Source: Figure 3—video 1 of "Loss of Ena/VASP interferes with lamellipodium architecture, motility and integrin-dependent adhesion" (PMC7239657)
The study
The authors use CRISPR/Cas9 to disrupt the genes for the three Ena/VASP family proteins (Evl, VASP and Mena), which are actin polymerases, in mouse cell lines. They then examine cell protrusions, migration and adhesion.

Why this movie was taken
It accompanies stainings of fixed cells by showing actin live in B16-F1 mouse melanoma cells migrating on laminin. There are three panels, one greyscale channel each: left, parental B16-F1; middle, EVM-KO (Evl, VASP and Mena all disrupted); right, labelled "VASP rescue", EVM-KO cells also transfected with mCherry-VASP. All cells express EGFP-LifeAct, which labels filamentous actin; the grey signal is presumably this marker, with mCherry not shown separately. Widefield epifluorescence, 40x objective, one frame every 10 s for 10 min. The clock at top right is min:s (00:00 to 10:00). Scale bar 15 µm. Many frames in the file are repeats (about 61 distinct).

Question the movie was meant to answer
How do the organisation and dynamics of actin, particularly at the cell edge, compare between the three kinds of cell during migration?

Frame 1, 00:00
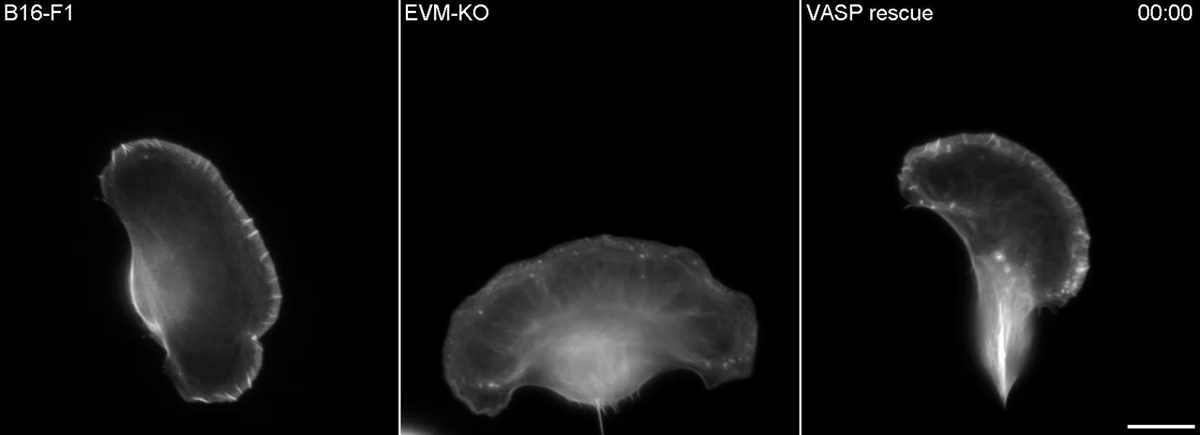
These B16-F1 melanoma cells crawl on laminin by pushing out a lamellipodium, a thin sheet in which, from other work, Arp2/3 complex nucleates branched actin whose growing ends press on the membrane while adhesions and myosin-driven contraction bring the rear along. Ena/VASP proteins sit at the tips of this network, where they speed filament elongation, shield barbed ends from capping when clustered (PMC10047565) and gather filaments into microspikes, the parallel bundles embedded in the sheet. Removing all three family members tests how much of the edge depends on them, and returning VASP alone tests whether one can suffice.

All three cells start out polarised, with a broad convex front and a concave or tapered rear. In the parental cell LifeAct marks a narrow actin-rich rim, about twice as bright as the sheet behind it and crossed by many short microspikes, and a strong actin cable, probably contractile, along the concave rear. A notch near one pole sets off a smaller lobe with its own spiky rim. The EVM-KO cell still spreads a wide front, but its rim is uneven and barely brighter than the sheet behind, with scattered puncta and almost no microspikes; diffuse actin and fine fibres fill the region behind. The VASP-rescue cell again has a dense rim with short bundles and bright spots, and thick actin bundles converge in its tail. One still frame of one cell each cannot yet show protrusion speed or bundle turnover.

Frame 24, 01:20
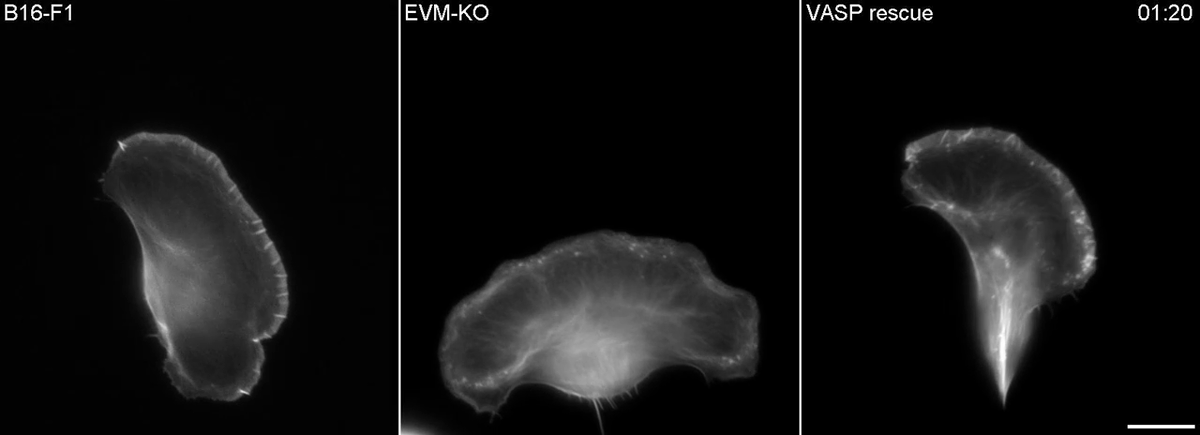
The parental cell crawls toward its convex edge by advancing the front while drawing in the rear. In 80 s most of its front gains about 2 µm and the middle of its concave rear moves about 3 µm. The LifeAct-rich cable along that rear keeps most of its brightness, dimming slightly toward the notched pole, and finer fibres now run from it into the cell body, so contractile actin there is probably being rearranged. Microspikes still span the advancing rim, so their filaments probably keep elongating at the tips as the surrounding network grows. The small lobe beyond the notch gains less than 1 µm, and its rim dims on the rear side while its spikes gather toward one corner, so protrusion there is weakening.

The VASP-rescue cell advances 1-1.5 µm with its dense, spiky rim, but its tail tip stays put while the tail thins, so the cell probably stretches against an adhesion that has not released. The EVM-KO front gains about 1 µm or less and its rear follows by a similar distance; its rim stays faint and scalloped, with puncta but no obvious microspikes. It can still hold a broad lamellipodium without Ena/VASP, but whether the slower advance reflects the knockout cannot be judged from one cell over this interval.

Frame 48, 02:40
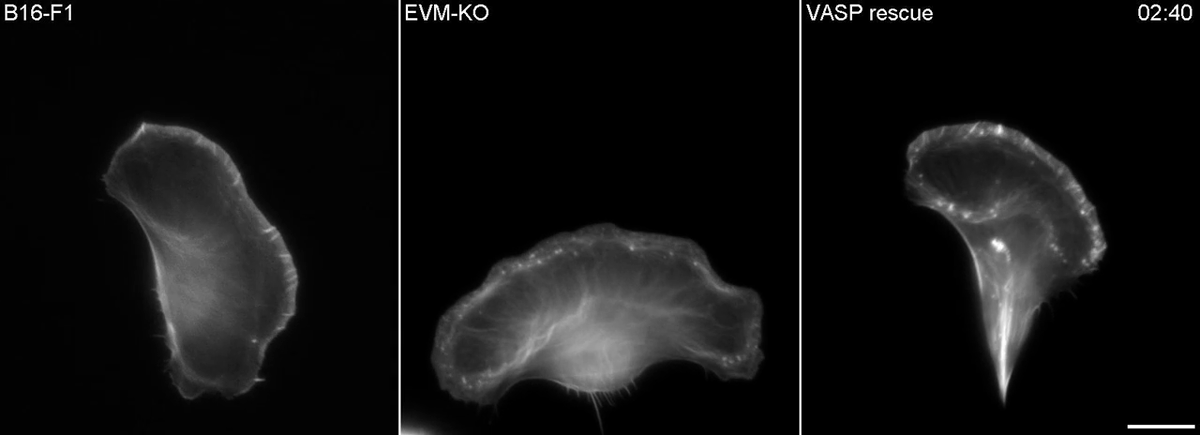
The parental cell keeps its microspikes while remodelling them. Two neighbours on the advancing side tilt toward each other, meet in a V and by 02:40 look like one bundle, so bundles probably drift sideways along the membrane and coalesce while their tips keep polymerising. The brightest spike, at one end of the front, swings into line with the edge. The concave rear retracts by up to 3.5 µm, outpacing the front. The small lobe beyond the notch goes on losing rim actin, and its gathered spikes merge into one bright bundle that by 02:40 pokes out beyond the membrane as the edge beside it draws back.

The EVM-KO cell gains about 1.5 µm at its crest and on one flank and 0.5-1 µm on the other, so its advance is uneven; its rear follows by about 1.5 µm. Puncta now line up behind its thin edge without extending into spikes, perhaps marking small adhesions or actin foci at the back of the lamellipodium.

The VASP-rescue cell advances 1-2 µm with a spiky rim, leaving a row of puncta behind one flank. Its tail tip remains anchored while the tail keeps thinning, and an actin focus where the tail meets the body, present since the start, brightens by roughly a quarter.

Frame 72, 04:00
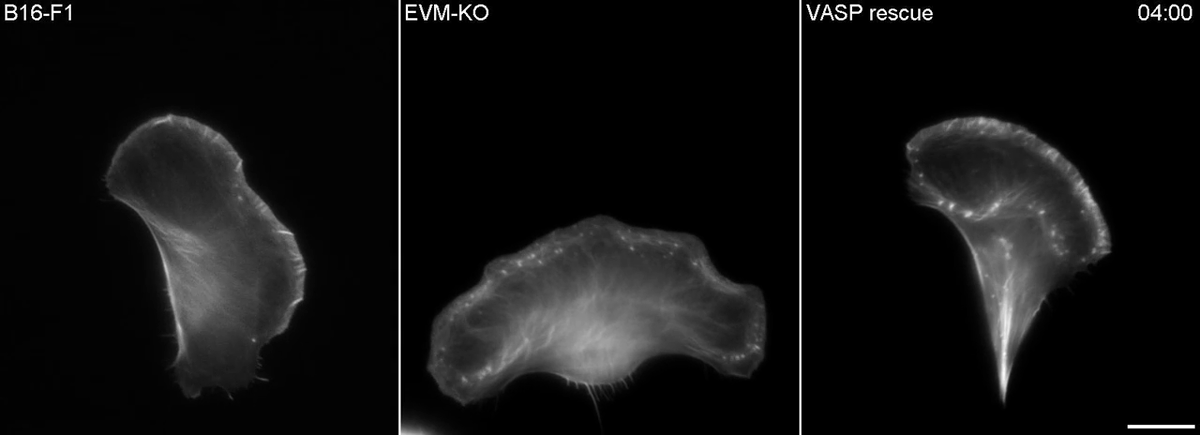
The parental cell bends its front into two lobes, because protrusion continues at both while the stretch between them lags. Each lobe gains about 2-2.4 µm against less than 1 µm in the saddle, which regains short microspikes by 04:00, suggesting actin assembly there is recovering. The prominent spike on the lobe farther from the notch slides several micrometres along the edge and flattens against it, as expected if an oblique bundle keeps growing at its tip; this strengthens the lateral-drift explanation. Behind the retracting concave rear, fibres gather and brighten, probably as contractile actin consolidates again. The small lobe beyond the notch stops protruding and starts to become a tail: its rim has lost about half its LifeAct signal since the start, and its edge withdraws 1.5-2 µm while the exposed bundle and newer fibres hold still outside it. Some microspikes there are probably becoming retraction fibres.

The EVM-KO crest advances about 1.5 µm behind a smooth, faint rim, with puncta but still no clear microspikes, so it lags the parental lobes. Its curved internal bundles blur into diffuse actin.

The VASP-rescue cell advances 1-1.5 µm with its dense rim. The brightened focus at its tail base largely disperses within 20-40 s, so that surge was transient, while the tail tip stays anchored.

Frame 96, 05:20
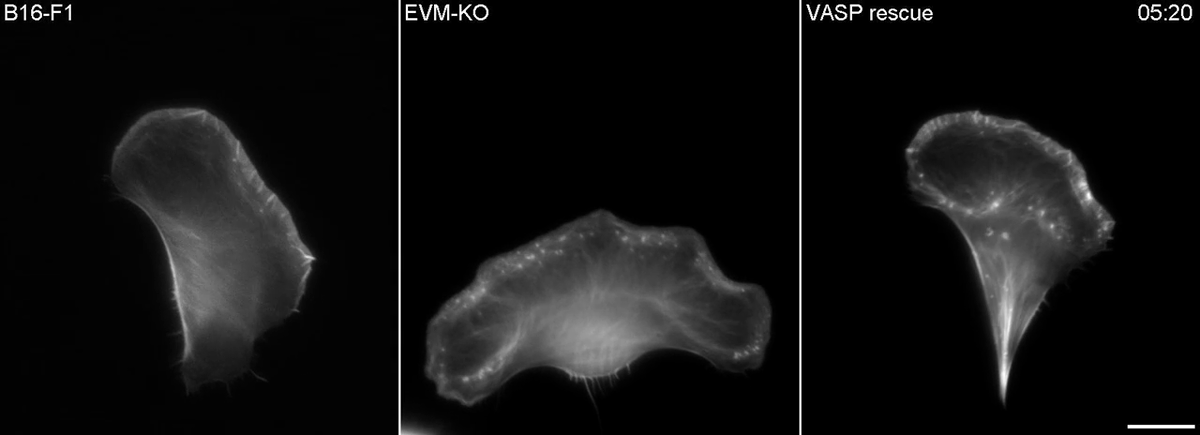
The parental cell evens out its front: the lagging saddle now protrudes fastest, gaining more than 3 µm while the lobe farther from the tail gains 1.5-2.5 µm, so the edge between the lobes becomes nearly straight. Short microspikes persist there, supporting the earlier idea that actin assembly was recovering. On the tail-side lobe, a bright oblique bundle moves along the edge and converges with neighbouring spikes into a pointed corner by 05:20. The margin just behind that corner stalls, and nearer the tail it withdraws 2-4 µm past fibres that stay in place, so lateral drift probably gathers bundles where protrusion gives way to retraction. The fibres behind the concave rear dim again, so their earlier brightening did not last.

The EVM-KO crest and flanks advance only about 1 µm, with the rear following; its faint rim becomes more angular and still lacks clear microspikes, while puncta persist behind it.

The VASP-rescue cell advances 1-2 µm along most of its front but stalls and becomes concave along its flank, where actin bunches into bright patches, perhaps clustered bundles or local folding. A dense, VASP-supported rim therefore does not guarantee advance everywhere. The corner between this flank and the tail is pushed out to a point, and the tail remains anchored.

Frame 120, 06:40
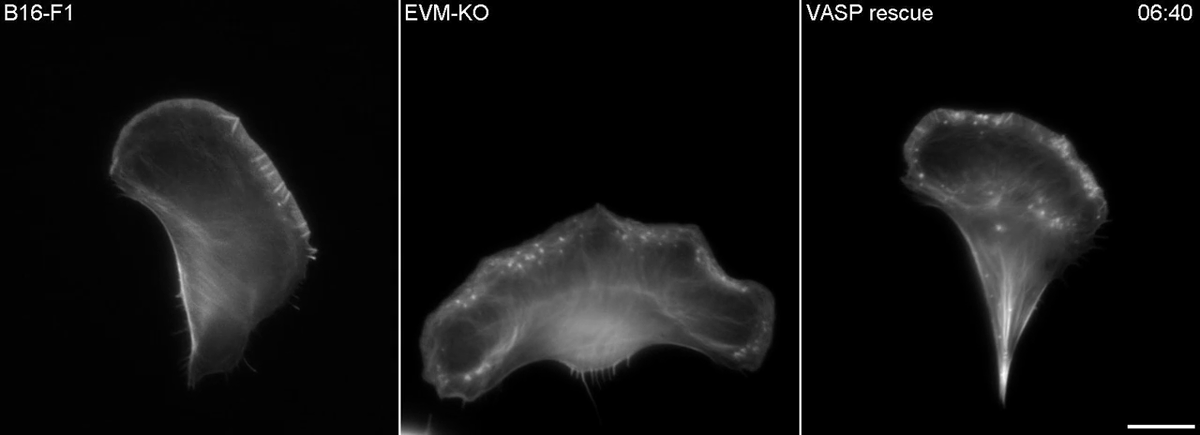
The parental cell turns its former saddle into the leading part of its edge, which gains about 3-4 µm and carries a regular comb of microspikes; this fits fully recovered actin assembly there. Two oblique bundles farther along the front travel several micrometres along the edge and meet tip to tip in a V by 06:40, the sideways convergence seen earlier. At the tail-side corner the advance ends, and the edge beyond it withdraws 1.5-3.5 µm, rounding off and dimming. The bright bundle there gives way to short spikes projecting beyond the margin, whose tips stay where the corner was. The membrane has probably drawn back around stiff bundles, as it did at the tail, rather than filopodia having grown out. The tail narrows as both its sides retract.

The EVM-KO crest gains about 1 µm and sharpens to a point, still with puncta but no clear microspikes.

The VASP-rescue front gains about 1 µm, and its stalled flank recovers, pushing out 1-2 µm so that the concavity fills as its bright patches break into smaller foci; both the stall and the patches were transient. The pointed corner beside it withdraws about 3 µm instead, leaving fine spikes outside. The anchored tail still resists forward movement.

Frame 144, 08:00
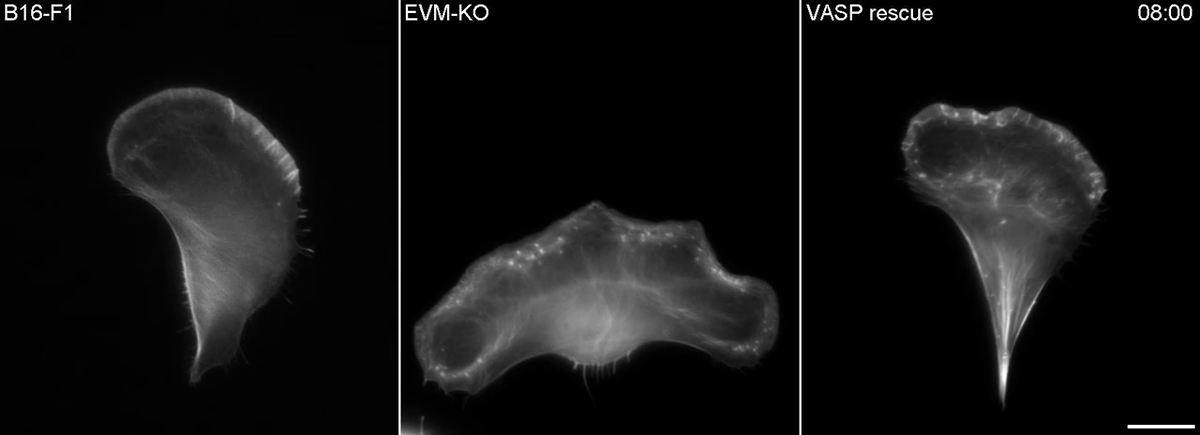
The parental cell is turning: its front gains about 2.5 µm at the crest and more than 4 µm along the microspike comb, while the tail-side flank withdraws 2.5-3.5 µm. Microspikes once embedded in that flank now stand outside the membrane, and the tips of those already exposed move no more than about 1 µm. This favours retraction around anchored bundles over filopodial growth. The V-shaped pair coalesces by about 07:20 into what looks like one bundle, which then swings nearly perpendicular to the edge and lengthens, as if meeting bundles can fuse while still elongating at the tip. The comb becomes denser as its part of the edge advances.

The EVM-KO cell mostly widens, gaining about 1-1.5 µm at its opposite flanks and less at the crest, still behind a faint rim with puncta but no clear microspikes. Actin has been building up along one concave, slow-moving stretch of its edge, perhaps as a contractile arc.

The VASP-rescue front gains 1-2 µm on either side of a lagging notch, where actin transiently brightens, perhaps by local folding, while the corner near the tail withdraws another 2-3 µm. Foci behind the front disperse into a loose mesh. The tail remains anchored, and a cable along its edge below that corner brightens, probably under rising tension.

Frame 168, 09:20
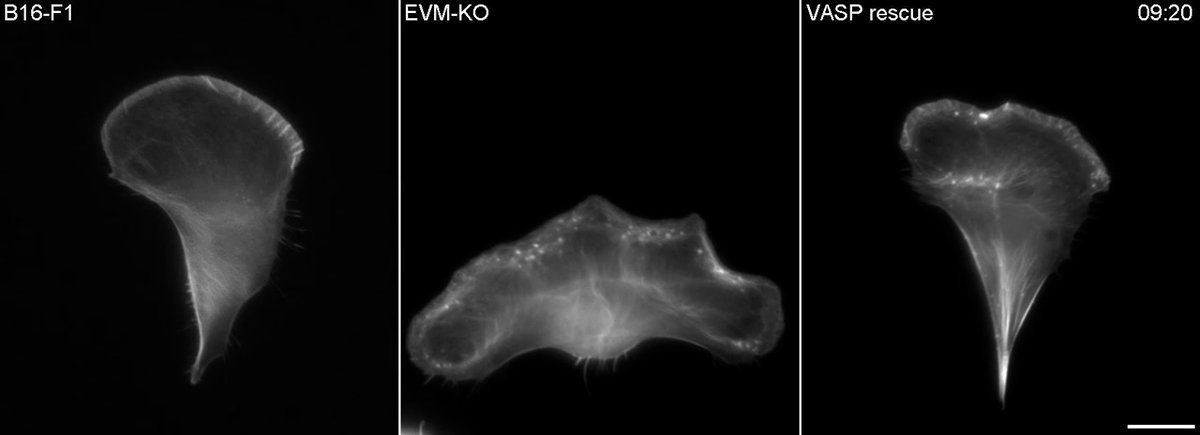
The parental cell completes its turn by concentrating protrusion in a fan-shaped front, which gains about 2.5-4.5 µm, most of it along the microspike comb, while the flank behind withdraws 3-4 µm. The exposed fibres no longer hold still: their tips draw in by 2-2.5 µm, less than the membrane, whereas fine fibres on the opposite side of the cell keep their place. They are probably retraction fibres whose anchors are now slipping or detaching. Microspikes crowd and brighten at the sharp corner between front and flank, probably because lateral drift stalls where protrusion ends. The fused bundle slides roughly 5 µm along the front, tilts and dims slightly, so it survives as a moving structure.

The EVM-KO cell keeps widening, gaining 1-1.5 µm at its crest and one flank and a little less at the other, still without clear microspikes. One shoulder sharpens to a second point, and the actin band along the concave edge beside it brightens further.

The VASP-rescue front advances 1-1.5 µm on both sides of its notch, where actin condenses into an intense focus, probably by compression or folding; the brightening called transient at 08:00 has returned more strongly. Foci deeper in the cell brighten into a row at the lamella-body boundary, perhaps under contraction, while the tail tip remains anchored.

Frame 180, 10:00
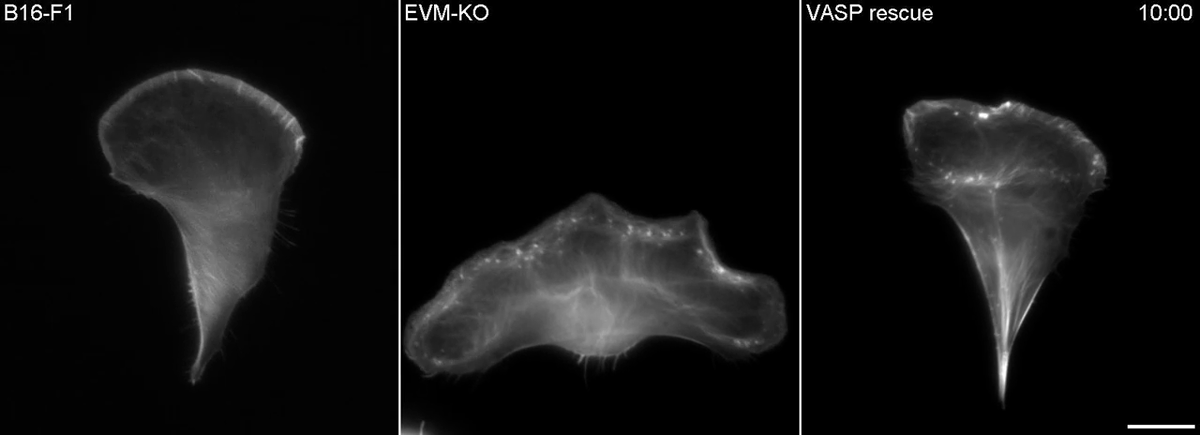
The parental cell keeps remodelling microspikes as its fan-shaped front advances another 1.5-2 µm. At the corner where protrusion ends, neighbouring bundles converge into one intense, bent bundle by 09:50, which dims by 10:00. The adjacent comb becomes sparser and fainter, supporting the view that lateral drift collects spikes there; some may also be disassembling. A new short spike appears at the crest beside the oblique bundle, which is still present. The exposed fibres on the flank keep fading and draw in by nearly 2 µm, about as far as the membrane behind them, so their hold on the laminin is probably failing.

The EVM-KO cell gains under 1 µm at its crest and most of its flanks, keeps its bright concave band and still forms no clear microspikes. The VASP-rescue cell holds its notch focus while a second brightens beside it; one lobe turns angular and the opposite corner rounds off, with the tail tip still anchored.

Over ten minutes, this knockout cell protruded without clear microspikes, and its edge moved more slowly than either of the others, while VASP alone accompanied a dense, spiky rim. One cell each cannot establish how general the speed difference is.

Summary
Crawling B16-F1 cells push out a lamellipodium by assembling actin against the membrane, while adhesion and probably contraction control the rear. The parental cell carried a LifeAct-rich rim crossed by microspikes throughout. A small spiky lobe at one pole lost its rim by 04:00 and became the tail. The front bent into two lobes by 04:00, evened out by 05:20, then turned: its far side kept advancing while the tail-side flank withdrew (from about 05:20 on), leaving a fan-shaped front and a narrow tail. Its microspikes slid sideways, converged and, near 07:20, appeared to fuse.

The EVM-KO cell kept protruding behind a thin, faint rim without clear microspikes, while puncta accumulated behind it. Its crest gained roughly 9 µm in ten minutes and sharpened, its rear followed about as far, and the cell widened. Actin built up along one concave, slow stretch of its edge (08:00-10:00).

The VASP-rescue cell kept a dense, spiky rim. One flank stalled by 05:20 and recovered by 06:40, while the corner beside it withdrew, and a notch in its front gathered bright actin between 08:00 and 10:00. Its tail tip never released and the tail thinned, so the cell stretched, and its front gained about 7-8 µm.

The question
The movie partly answers it. Edge organisation differs plainly: microspikes cross the parental rim (00:00, 02:40, 08:00), the EVM-KO rim lacks clear spikes throughout and is only 1.1-1.3 times as bright as the sheet behind it, and the rescue rim is spiky and about twice as bright (00:00, 02:40). Ena/VASP proteins therefore appear important for microspikes and a dense rim but not for protrusion itself, and VASP alone seems able to restore much of this structure. A companion EGFP-fascin movie agrees: spikes in its parental and rescue cells, none evident in its knockout. B16-F1 cells without Ena/VASP are also reported to virtually lack microspikes (PMC10047565).

Dynamics differ too, less securely. Where the edge advanced, it averaged 1.2-2.1 µm/min in the parental cell, 0.6-0.9 in the knockout and 0.8-1.1 in the rescue; the knockout was slowest in every interval. The rescue crest gained no more than the knockout's overall, perhaps because its tail stayed attached. A companion phase-contrast movie shows the same order, and protrusion is reported to be slower in knockout than wild-type cells (PMC13582894). One cell each, with unknown LifeAct and VASP levels, cannot establish the size of the difference or full rescue.

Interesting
1. Parental microspikes drift along the edge and collect where protrusion ends (05:20, 10:00). In fibroblasts, a bundle's tilt combined with retrograde flow accounts for such drift (PMC7296148). Here the drift is clear, the mechanism only probable. Photobleached marks on LifeAct-independent labelled actin, with a tip marker, would separate tip growth from sliding of whole bundles.

2. Where the parental edge withdraws, microspikes are left outside it, first at the future tail (02:40-05:20) and later along the flank (06:40-10:00). Tips hold still at first; on the flank they draw in by about 4 µm after 08:00. I am fairly confident that they become retraction fibres, less sure why they let go. Imaging membrane, adhesion markers and substrate contact together would test it, as would asking whether the spike-poor knockout leaves fewer such fibres; its rear does bear some.

3. Puncta become more numerous behind the EVM-KO rim, forming rows by 05:20 that persist to 10:00, but not in the parental cell. They could be small adhesions or actin foci unrelated to adhesion. The rescue cell has as many, so I doubt they are specific to the knockout. Live paxillin and Arp2/3 labelling, with counts across many cells, would identify them.

